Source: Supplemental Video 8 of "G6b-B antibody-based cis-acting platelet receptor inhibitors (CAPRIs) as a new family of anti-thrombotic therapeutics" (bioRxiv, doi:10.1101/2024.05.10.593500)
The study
The authors build bispecific single-chain antibody fragments (bi-scFvs) meant to bring the co-inhibitory platelet receptor G6B next to an activating receptor, either the collagen receptor GPVI or the Fc receptor CD32A. They test what these and single-target fragments do to platelet function, in suspension and under flow.

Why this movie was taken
It is one of eight flow-chamber movies comparing untreated blood with blood given different fragments. Here, hirudin-anticoagulated whole blood from a healthy human donor was treated with 0.2 µM of the single-target CD32A scFv for 15 min at 37°C, then perfused through a channel coated with collagen (200 µg/ml) at 1,500 s-1 for 5 min at 37°C. Single panel, label-free differential interference contrast (DIC) microscopy in greyscale; no fluorescent marker. Printed clock (top left, read as min:s) runs from 00:00 to 04:40, 29 frames, about 10 s apart. No scale bar; flow direction is not stated. The 'videocandy.com' text is a software watermark.

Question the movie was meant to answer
In blood treated with the CD32A scFv, do platelets adhere and aggregate on the collagen-coated surface under flow, and if so, when, where and how much?

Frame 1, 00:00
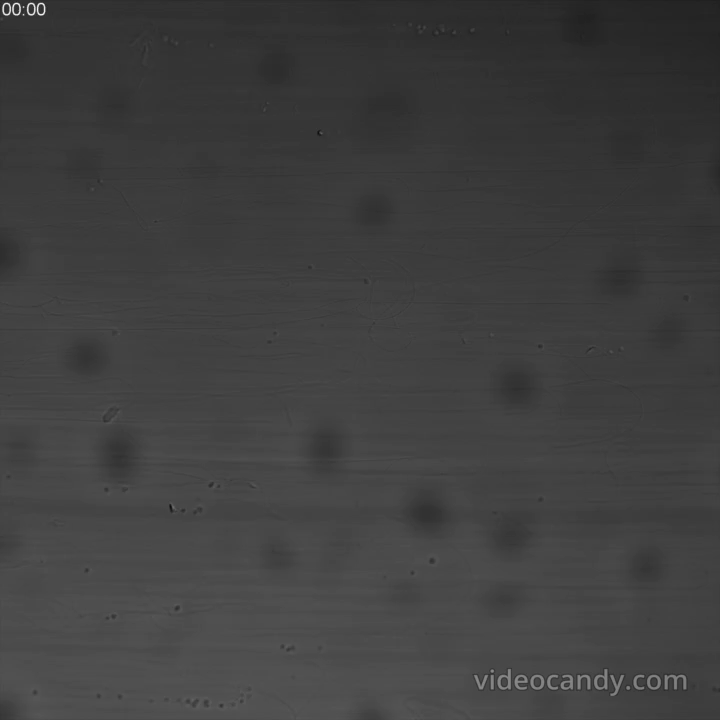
The system is a stand-in for a damaged vessel wall: collagen fibres exposed to flowing human blood at arterial shear. In such assays, plasma von Willebrand factor normally binds collagen and catches platelets through GPIb. GPVI then binds the collagen and signals through its ITAM-bearing partner, the FcR γ-chain. This activates the integrins α2β1 and αIIbβ3, so platelets hold firmly, and they release ADP and thromboxane, which recruit more platelets into aggregates. Hirudin blocks thrombin, so growth should depend on collagen and these secreted signals, with little or no fibrin.

The scFv targets CD32A, an ITAM receptor for IgG immune complexes that is not a collagen receptor. Whether it amplifies αIIbβ3 signalling without immune complexes is disputed: earlier studies said it does, but human CD32A made no difference to thrombi that mouse blood formed on collagen in nearly this same assay (PMC13464229). The experiment therefore asks whether binding CD32A alone changes thrombus formation.

At 00:00 the surface is almost bare. Thin, curving collagen fibres are visible, and small platelet-sized bodies sit singly or in short rows, some beside fibres. These are probably the first adherent platelets, although DIC cannot identify them and one frame cannot show that they are held. The fine parallel streaks are probably blood cells blurred by flow, suggesting perfusion has begun. No multilayered aggregate is present, so this frame is the baseline.

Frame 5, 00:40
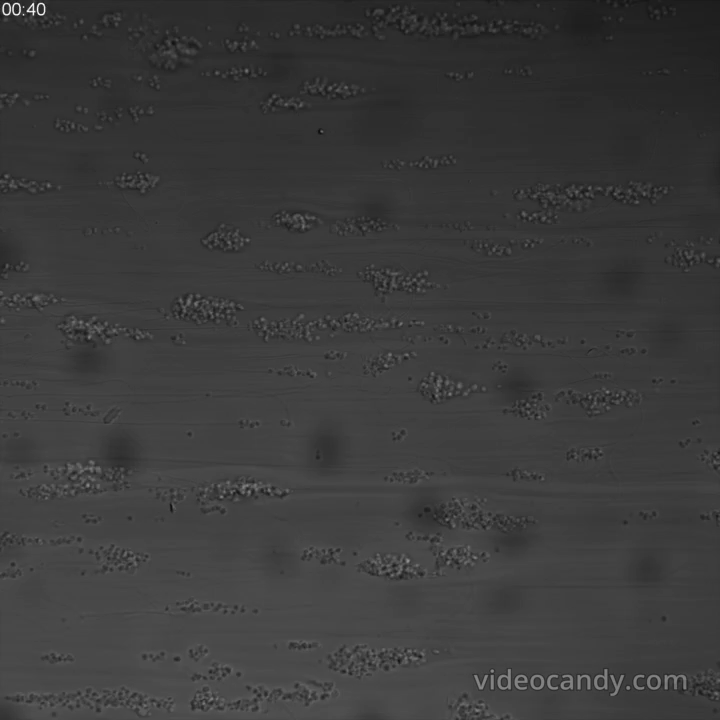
Platelets are now adhering and aggregating quickly, so the CD32A scFv has not stopped collagen from capturing and probably activating them. By 00:10 single platelets sit in short strings and a few have already gathered into small clusters. By 00:20 such clusters are several times more numerous, and from 00:30 to 00:40 many thicken into dense islands whose overlapping platelets suggest more than one layer. Rows present at 00:00 lie where large aggregates now stand, supporting the earlier reading that those bodies were adherent platelets.

The islands grow in place and merge with neighbours, while most of the collagen between them stays bare. This suggests that new platelets join existing ones, probably through αIIbβ3 bridged by fibrinogen or von Willebrand factor and reinforced by locally released ADP and thromboxane. The islands lengthen along the flow axis, and from 00:10 to 00:40 one end gains about twice as much new platelet cover as the other. That end is probably downstream, where slower flow lets platelets be caught. Whether the scFv alters the rate needs the untreated movie.

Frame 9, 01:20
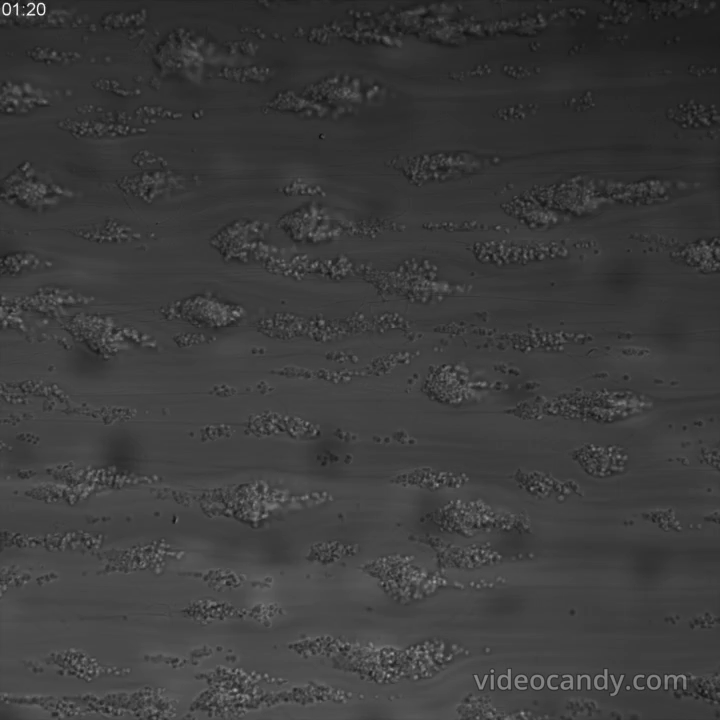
The aggregates are now building upward as well as outward, turning from platelet patches into three-dimensional thrombi, so the CD32A scFv is not preventing sustained growth. Their centres become crowded and parts blur, probably because the upper platelets rise above the focal plane. The larger thrombi swell steadily from 00:40 to 01:20, consistent with ongoing αIIbβ3-mediated recruitment driven by ADP and thromboxane, since platelets in the upper layers no longer touch collagen.

Growth is biased toward one end: several thrombi keep a blunt, rounded face while strings of single platelets accumulate at the opposite tip, and the tail ends gain roughly two and a half times as much new cover as the faces. This strengthens the earlier reading that the tails mark the downstream side, where the thrombus probably shelters arriving platelets from shear.

New sites are still being seeded. Scattered platelets near the centre form two small groups by 01:00 and one island by 01:10. Neighbouring aggregates also join into longer masses, yet much collagen stays uncovered, so recruitment still favours existing thrombi. No large thrombus visibly breaks away.

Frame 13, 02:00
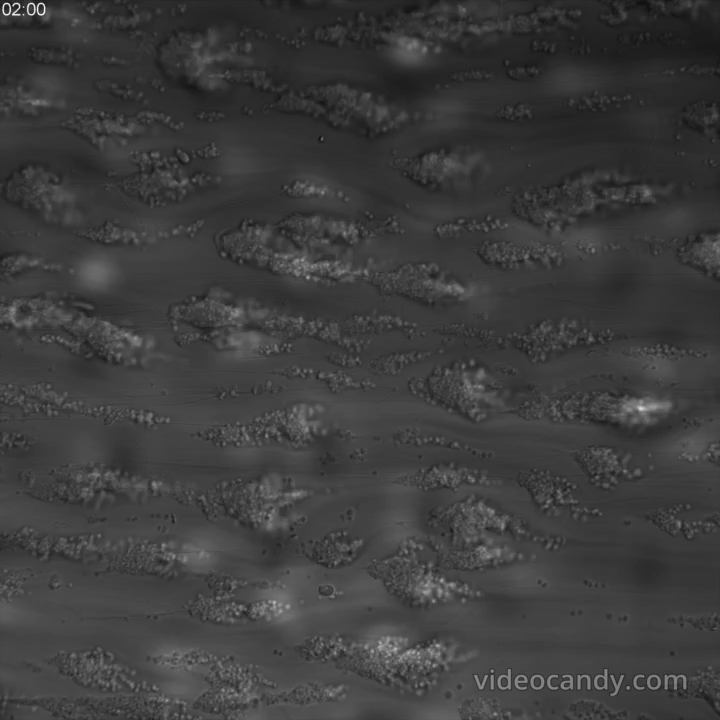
The thrombi are now growing mainly in height and toward their downstream ends. Between 01:20 and 02:00 their sheltered tips swell into bright, blurred masses, probably platelets stacked above the focal plane. In-focus area therefore increasingly understates thrombus size. Secreted ADP and thromboxane could collect in these sheltered zones and keep αIIbβ3 active there.

Neighbouring thrombi also fuse: two near the centre join around a small gap, and another joins the platelet row downstream. Streaks of passing blood bend around the larger thrombi, which now seem to divert flow and probably raise shear on their exposed sides. Several upstream edges move slightly downstream while the collagen-bound background stays put, suggesting drag or platelet contraction, perhaps both.

Larger blood cells, probably red cells, begin to be caught. A smooth, elongated body lodges beside one thrombus at 01:40 and stays. A rounded cell several platelets wide, perhaps a leukocyte, appears on open surface at 01:50 and is still there at 02:00. By 02:00 a crescent-shaped body is wrapped around the upstream tip of the central thrombus, as if flow presses it there, which supports the assumed flow direction. Thrombus growth continues despite the CD32A scFv, and no large thrombus visibly detaches.

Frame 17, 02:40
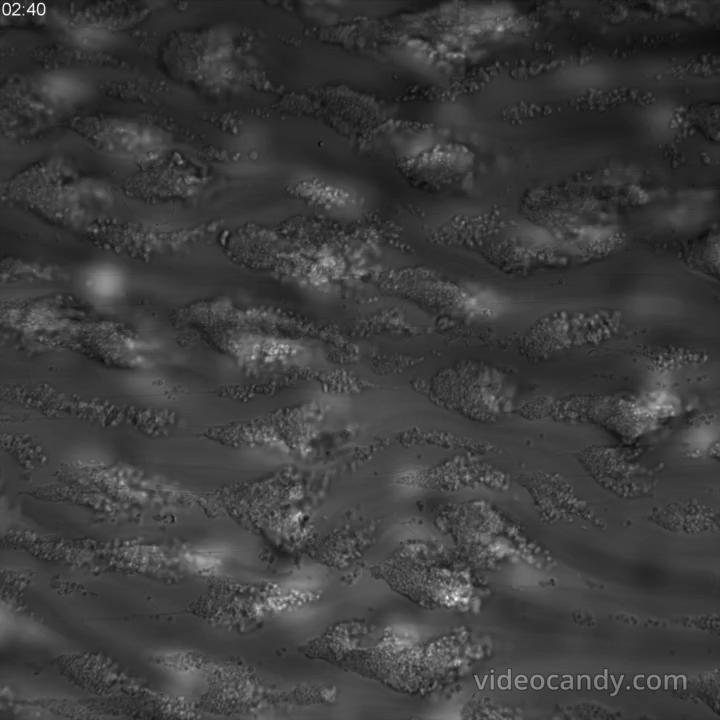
The thrombi are consolidating as well as enlarging: platelets fill gaps inside existing masses faster than they found new ones. The paired thrombi near the centre close most of the space between them by 02:40, and loose platelet rows thicken into continuous bands. Growth is still greater at downstream ends but less strongly so than before, as flanks and gaps fill too. In contrast, a few small platelet groups on open collagen barely grow, which fits recruitment depending on nearby activated platelets and the ADP and thromboxane they probably release.

Some thrombi become more compact and rounded, and their presumed upstream edges creep further downstream. This suggests actomyosin pulling through αIIbβ3, although drag could also pack them. Several are now wedges, narrow upstream and broad downstream, as expected if platelets keep adding behind a narrow leading tip.

The large cell on open surface is gone by 02:20, so its attachment was temporary. The crescent-shaped body on the upstream tip of the central thrombus stays through 02:40, as does the elongated one beside its neighbour, so larger cells can be held for tens of seconds. No large thrombus visibly detaches, so growth persists despite the CD32A scFv.

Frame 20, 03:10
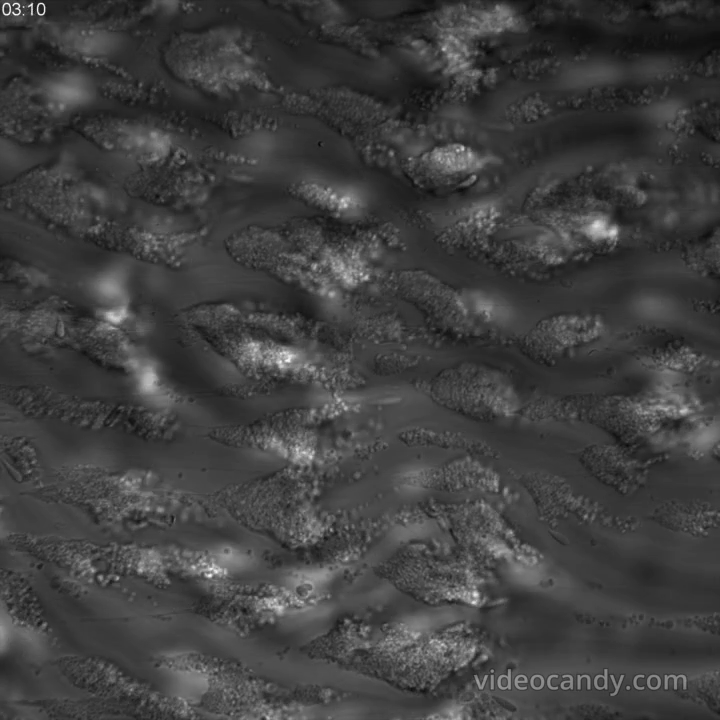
The thrombi are now linking sideways across the flow as well as lengthening along it, and upstream and downstream ends gain cover more evenly than before. Platelets connect the downstream tail of one large thrombus to the wedge beside it, and by 03:10 that wedge nearly meets the triangular thrombus next to it. Blurred bright masses build up at the end of another thrombus from 02:50, probably platelets stacking above the focal plane. Streaks of blood now weave between the thrombi, which are probably narrowing the lanes and creating more slow pockets for recruitment.

More smooth, elongated bodies several platelets long lodge along thrombus edges by 03:00 to 03:10, and a rounded cell sits on one tail. They are probably red cells stretched or seen edge-on, caught without obvious fibrin, though DIC cannot confirm this. The crescent-shaped body held on the central thrombus since 02:00 is gone by 03:00, so it too was held only temporarily.

Isolated platelet rows still change little. Thrombus growth continues with the CD32A scFv present, and no large thrombus visibly detaches.

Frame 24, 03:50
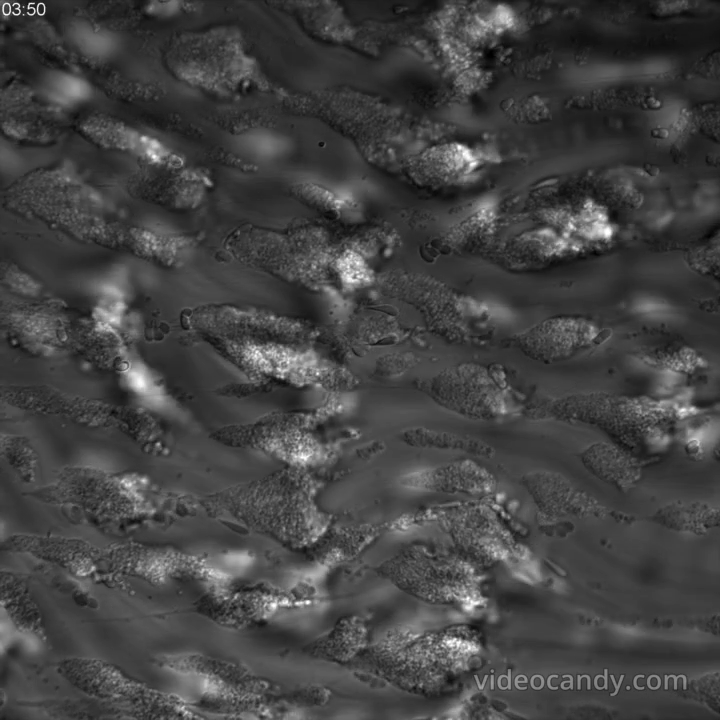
Platelet thrombi have nearly stopped spreading, while red cells are probably becoming trapped among them. Platelet cover, which was still climbing at 03:10, levels off from 03:20, although bright, raised masses keep enlarging slightly, so height still increases while footprints change little.

Smooth, disc-like or folded bodies, each several platelets wide, accumulate from 03:20 and are common by 03:50. One settles on the presumed upstream tip of the large central thrombus by 03:30 and stays, bent around it as if pressed there by flow. Others lie in sheltered tails, and two elongated cells flank a small platelet group. Narrowed lanes and locally slower flow probably favour this retention, perhaps helped by sticky platelet surfaces. A drop in perfusion could contribute, and some bodies may be leukocytes.

Thrombus outlines look smoother and tighter from 03:20, but the focus shifts at that moment, so sharper edges alone do not show contraction. One low, broad mass drawing into two lobes joined by a narrow neck is better evidence, and keeps platelet contraction plausible. With the CD32A scFv present, the thrombi therefore remain stable, and no large one visibly detaches.

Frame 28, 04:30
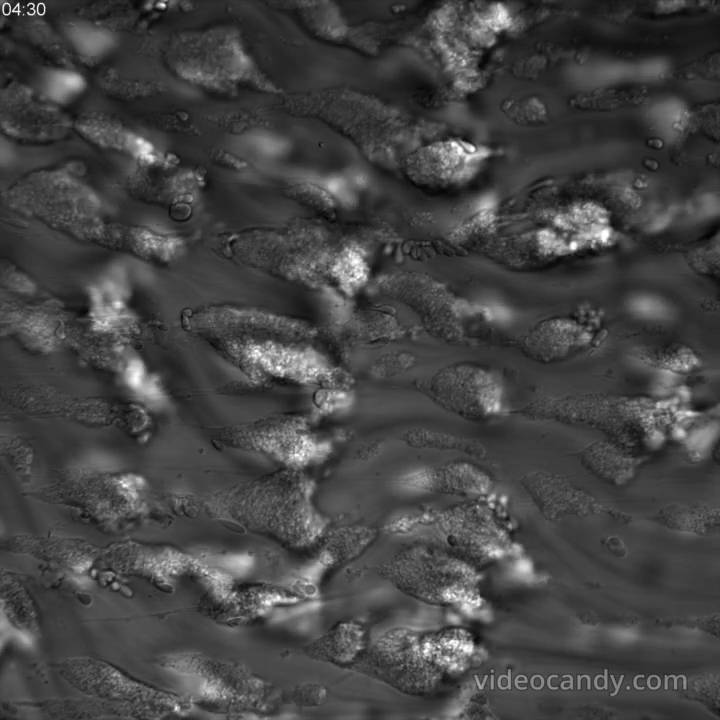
Red cells are now packing into sheltered gaps, while the platelet thrombi hold their ground and tighten. Between the tail of one central thrombus and the tip of the next, a pair of smooth cells becomes a short stack by 04:00. It lengthens upstream through 04:20, nearly bridging the gap. The side-by-side discs resemble rouleaux, strengthening the red-cell reading. High shear normally disperses rouleaux, so shear there is probably well below the nominal 1,500 s-1, although crowding against sticky platelets could also align the cells.

Another cluster collects behind an isolated thrombus by 04:20, but some trapped cells leave, so retention is still partly reversible.

Most platelet footprints barely change. Several small masses look rounder, and a thin platelet link between neighbours has opened by 04:30, consistent with contraction, though drag could contribute. Bright raised regions persist without clear large gains, suggesting that net growth is slowing despite continued flow. No large thrombus visibly detaches with the CD32A scFv present.

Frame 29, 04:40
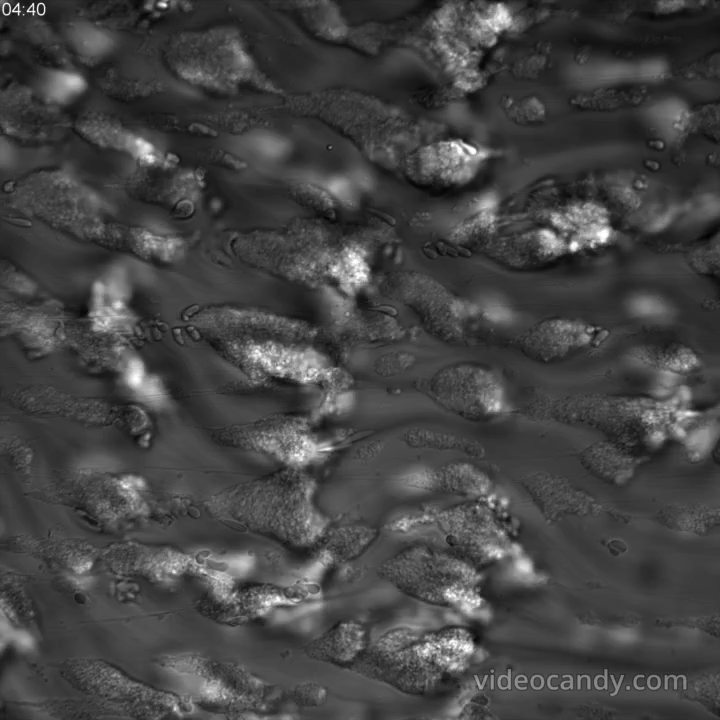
Trapped red cells are exchanging with the flowing blood, while the platelet thrombi hold. The stack that nearly bridged the gap between two central thrombi loses its upstream members. Four or so cells remain against the next thrombus's tip, and a couple stay in the first one's wake. The cluster behind the isolated thrombus has largely gone too. Meanwhile, several cells gather at the presumed upstream tip of another central thrombus, in the gap behind its neighbour. This supports loose retention by slow flow and crowding rather than firm adhesion; without thrombin, little fibrin would be expected to lock them in.

Platelet footprints and raised regions scarcely change, consistent with αIIbβ3 bonds holding the aggregates and net growth slowing. Overall, with the CD32A scFv present, platelets adhered within seconds, formed dense islands by 00:40, and built large, stable thrombi. The scFv therefore did not prevent thrombus formation. The study's untreated movie shows a similar course, with islands by 00:40 and large raised thrombi by 04:40, but one movie of each cannot exclude a partial effect.

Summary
Collagen under flow normally captures platelets through von Willebrand factor–GPIb, and GPVI then activates them. αIIbβ3, ADP and thromboxane recruit further layers, while hirudin blocks thrombin and so limits fibrin. CD32A is not a collagen receptor, and reports that it amplifies αIIbβ3 signalling without immune complexes are disputed (PMC13464229). Here the scFv was added to bind it.

At 00:00 the collagen was nearly bare, with scattered, probably adherent platelets. Strings and a few clusters formed by 00:10, many clusters by 00:20 and dense islands by 00:40. By 01:20 these were three-dimensional thrombi, lengthening along the flow; until about 02:00 one end, probably the sheltered one, gained roughly twice or more the new cover of the other. From 01:20 to 03:10 they thickened, fused and linked sideways, while streaks of passing blood bent around them. Some upstream edges crept downstream and masses became compact, probably through actomyosin contraction, although drag could contribute. A few larger cells, probably red cells, were caught from 01:40; from 03:20 many collected at thrombus edges and in gaps, and some left again. Platelet cover levelled off from 03:20 and raised regions from about 04:00, suggesting slower net growth. No large thrombus visibly detached.

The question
Yes: in blood treated with the CD32A scFv, platelets adhere and aggregate extensively on collagen. The movie answers this clearly for when and where, and partly for how much. Sparse platelets at 00:00 become many clusters by 00:20, dense islands by 00:40 and raised thrombi by 01:20. The 02:40 and 03:50 frames show large, fused thrombi across the field, which persist at 04:40 with open lanes between them. Amount can be judged only roughly, because the upper layers leave focus and there is no scale bar or platelet label.

The untreated movie follows a similar course, with islands by 00:40 and large raised thrombi at the end. The movie with glenzocimab, a GPVI blocker, leaves lower, sparser thrombi and more bare collagen. The scFv therefore shows no strong block of the kind seen when GPVI is targeted. A modest effect in either direction cannot be excluded from one movie each with different brightness and contrast, and nothing here confirms that CD32A was fully occupied.

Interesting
1. Probable red cells line up in gaps between thrombi from 03:50 to 04:40, some in rouleaux-like stacks, and some leave. Similar stacks appear late in the untreated movie, so this is not peculiar to the scFv. Crowded thrombi may create low-shear pockets. I am fairly confident of the cell type, less so of the cause. Glycophorin A labelling, particle velocimetry and inlet pressure recording would separate local shelter from falling perfusion.

2. Upstream edges draw back and masses compact by 02:40, and a broad mass forms two lobes by 03:50. This suggests contraction without much thrombin, perhaps driven by ADP and thromboxane. My confidence is low to moderate, since drag could also pack platelets and a focus shift from 03:20 to 03:50 sharpens outlines. Flow-stop tests with confocal volume imaging would help. Blebbistatin would too, if added after thrombi form, because it also weakens GPVI-driven activation (PMC10877441).

3. Small platelet rows on open collagen barely grow while neighbouring thrombi enlarge. Growth may need a threshold of local ADP and thromboxane, or collagen may be patchy. My confidence is low to moderate. Calcium and P-selectin imaging, collagen labelling, and P2Y12 or cyclooxygenase inhibition could test this.

